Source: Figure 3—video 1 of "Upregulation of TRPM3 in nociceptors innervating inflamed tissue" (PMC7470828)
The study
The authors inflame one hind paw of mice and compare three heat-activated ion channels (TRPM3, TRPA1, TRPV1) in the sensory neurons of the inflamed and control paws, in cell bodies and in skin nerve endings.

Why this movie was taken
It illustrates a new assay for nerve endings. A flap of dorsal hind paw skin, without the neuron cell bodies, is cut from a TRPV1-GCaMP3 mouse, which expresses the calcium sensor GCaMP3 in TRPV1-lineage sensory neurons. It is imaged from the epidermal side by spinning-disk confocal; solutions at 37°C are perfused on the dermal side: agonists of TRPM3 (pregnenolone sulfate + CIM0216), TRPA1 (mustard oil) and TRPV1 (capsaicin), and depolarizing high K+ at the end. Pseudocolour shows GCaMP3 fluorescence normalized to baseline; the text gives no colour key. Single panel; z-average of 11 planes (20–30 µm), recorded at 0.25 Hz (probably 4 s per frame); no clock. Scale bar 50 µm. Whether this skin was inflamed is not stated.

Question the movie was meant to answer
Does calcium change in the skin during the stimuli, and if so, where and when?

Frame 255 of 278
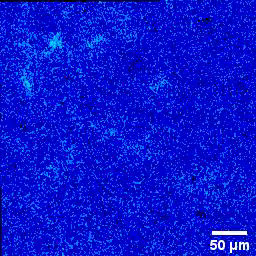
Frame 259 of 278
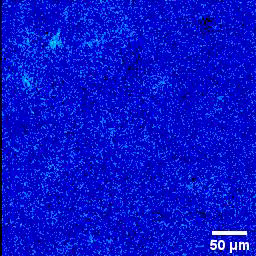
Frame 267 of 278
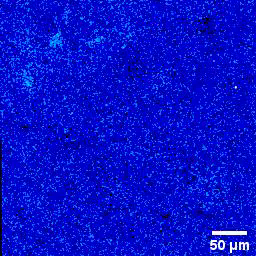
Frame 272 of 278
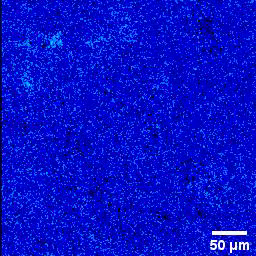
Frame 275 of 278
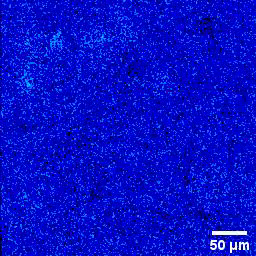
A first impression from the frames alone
Late below-baseline spots fall on or near fibres that had responded earlier. Seen: as the field goes quiet after high K+, GCaMP3 drops below baseline in small areas. By eye, several lie within roughly 10 µm of earlier responders: the bent fibre's hotspot (frames 267-278), the oblique fibre (254-278), the fork stem (275) and the near end of the wavy fibre (254, 278). At least one dark spot, near the far corner, does not overlie an obvious responder. The notes treated these areas only as drift. Inference: this could be a true undershoot, with resting calcium lowered by strong extrusion after loading. It could also be bleaching, or loss of focus of fibres that had resting fluorescence. If focus loss explains it, the final silence is partly blindness. If undershoot explains it, calcium handling is reset after activity.

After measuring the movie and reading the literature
Late darkening of fibres, probably not low calcium
At the end of the movie all 48 sampled pieces of responding nerve fibre drop below starting brightness, more than most of their surroundings, but two silent bright spots and the background also fade and no dip followed earlier responses, so fading of the signal is likelier than a fall in calcium, although the cause could not be tested.

The test that would settle this cannot be run: the file has no raw z-stack and no calcium-insensitive label. What follows is one field in one movie.

The observation is real. I cut the responding fibres into 48 segments. All 48 end below their starting brightness, and 27 are darker than 95% of background tiles. None of 2000 shifted maps gave as strong an overlap. It appears late: at frames 252-256 responders are still the brighter pixels. The oblique-fibre spot was dark before any drug.

Is resting calcium low? Several measurements argue against it. The darkest spot is not a responder but a silent bright blob in the raw image of Fig 3B, and a second silent blob darkens strongly too. Of 11 silent raw-bright sites, all fall after frame 246 and 8 end below baseline. Silent background falls in step with the fibres, without recovery. The depth of darkening is unrelated to the K+ response (rho=0.01, n=48), and no dip followed earlier large responses: 0 of 37 segments after the TRPM3 agonists, 0 of 6 after mustard oil and 0 of 14 after the burst at frames 209-218.

Other measurements went against my reading. Only 2 of the 11 silent sites darken as far as the typical fibre does, and 3 remain above baseline. The tissue shifts sideways at frames 253-258, as the dimming steepens, but 33 earlier frames with a similar edge strip show no dimming, and the strip later shrinks while dimming goes on. A bright patch that persists does not consistently blur. So sideways movement alone is insufficient, and movement in depth is an inference from timing and from correction having been for translation only.

My judgement is that a non-calcium loss of signal, by focus or bleaching, accounts for most of it (about 70%). Washout effects on pH or tissue shape, and a true undershoot, share the rest at about 15% each. Fibres with resting fluorescence would fall further than empty background in either case, so the excess on fibres does not decide between them.

The source paper plots small terminal falls in Fig 3C without comment. One of four traces in Fig 4B does the same, by eye more than a calcium fall could produce. Fig 4 supplement 1 and Fig 2 do not bear on it. The nearest known result is that motion imitates calcium signals and needs a reference channel (PMC9518861).

What remains is a caution: quietness in the last 30 or so frames should not be taken as silence of the endings.

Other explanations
1. True calcium undershoot, about 15%. For: 48 of 48 responder segments below baseline, 27 of 48 beyond nearly all background, and few silent bright sites matching them. Against: silent blobs and background fall too; no link with K+ response (rho=0.01) and no significant link with earlier peak (rho=-0.15, p=0.31); 0 of 37, 0 of 6 and 0 of 14 dips after earlier activity; no recovery by the end. A dip specific to high K+ is not excluded.
2. Photobleaching as main cause, about 20% (part of the 70% above). For: continuous, unrecovered, favours fluorescent structures, no consistent blur. Against: background only about -3 by frames 218-223, then a sharp acceleration; constant exposure should bleach steadily (inference); 3 of 11 silent bright sites stay above baseline.
3. K+-washout effects on pH, swelling, temperature or perfusion, about 15%. Timing fits; untested, and could also move the tissue.
4. Noise or compression. Rejected: persistent spots and the shift test.

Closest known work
- PMC7470828 (source, opened): same recording; terminal falls plotted but not discussed.
- PMC9518861 (opened at passages): nearest known result. Motion causes fluorescence changes in GCaMP imaging that are hard to tell from neural signals; an activity-independent red channel is used to correct them. Differs: moving worms, not skin endings after K+. What is left as new here is only a caution about this movie's last 30 or so frames.
- PMC3481352 (opened at passages): PMCA speeds recovery after depolarization in rat sensory neurons, a possible undershoot mechanism; cell bodies with Fura-2; keyword search found no undershoot.
- PMC3646678 (opened at passages): sodium-calcium exchangers in trigeminal neurons; no undershoot found by keyword.
- PMC10880540 (opened at passages): single-wavelength indicator intensity depends on path length, concentration and detection; about Fluo4 in dissociated neurons.
- PMC4282566 (search result only): activity lowers pH in fly boutons.

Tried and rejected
- My first wording, that silent patches darken as much or more than fibres: narrowed, since it holds for 2 of 11 sites.
- Sideways movement as sufficient cause: rejected, 33 earlier shifted frames without dimming.
- Blur of a persistent patch as proof of defocus: no consistent change.
- An apparent tendency for K+-silent fibre pixels to be darkest (-26.0 against -19.7): not upheld by segment (rho=0.01).
- Weak pixel correlation with earlier peak (r=-0.18): not significant by segment.
- Resting brightness from quiet noise: too noisy. Raw figure in the sandbox: unavailable.
- Registration doublets: dark map lies within 1-2 px of the fibres.
- Calibration to F/F0: not attempted.

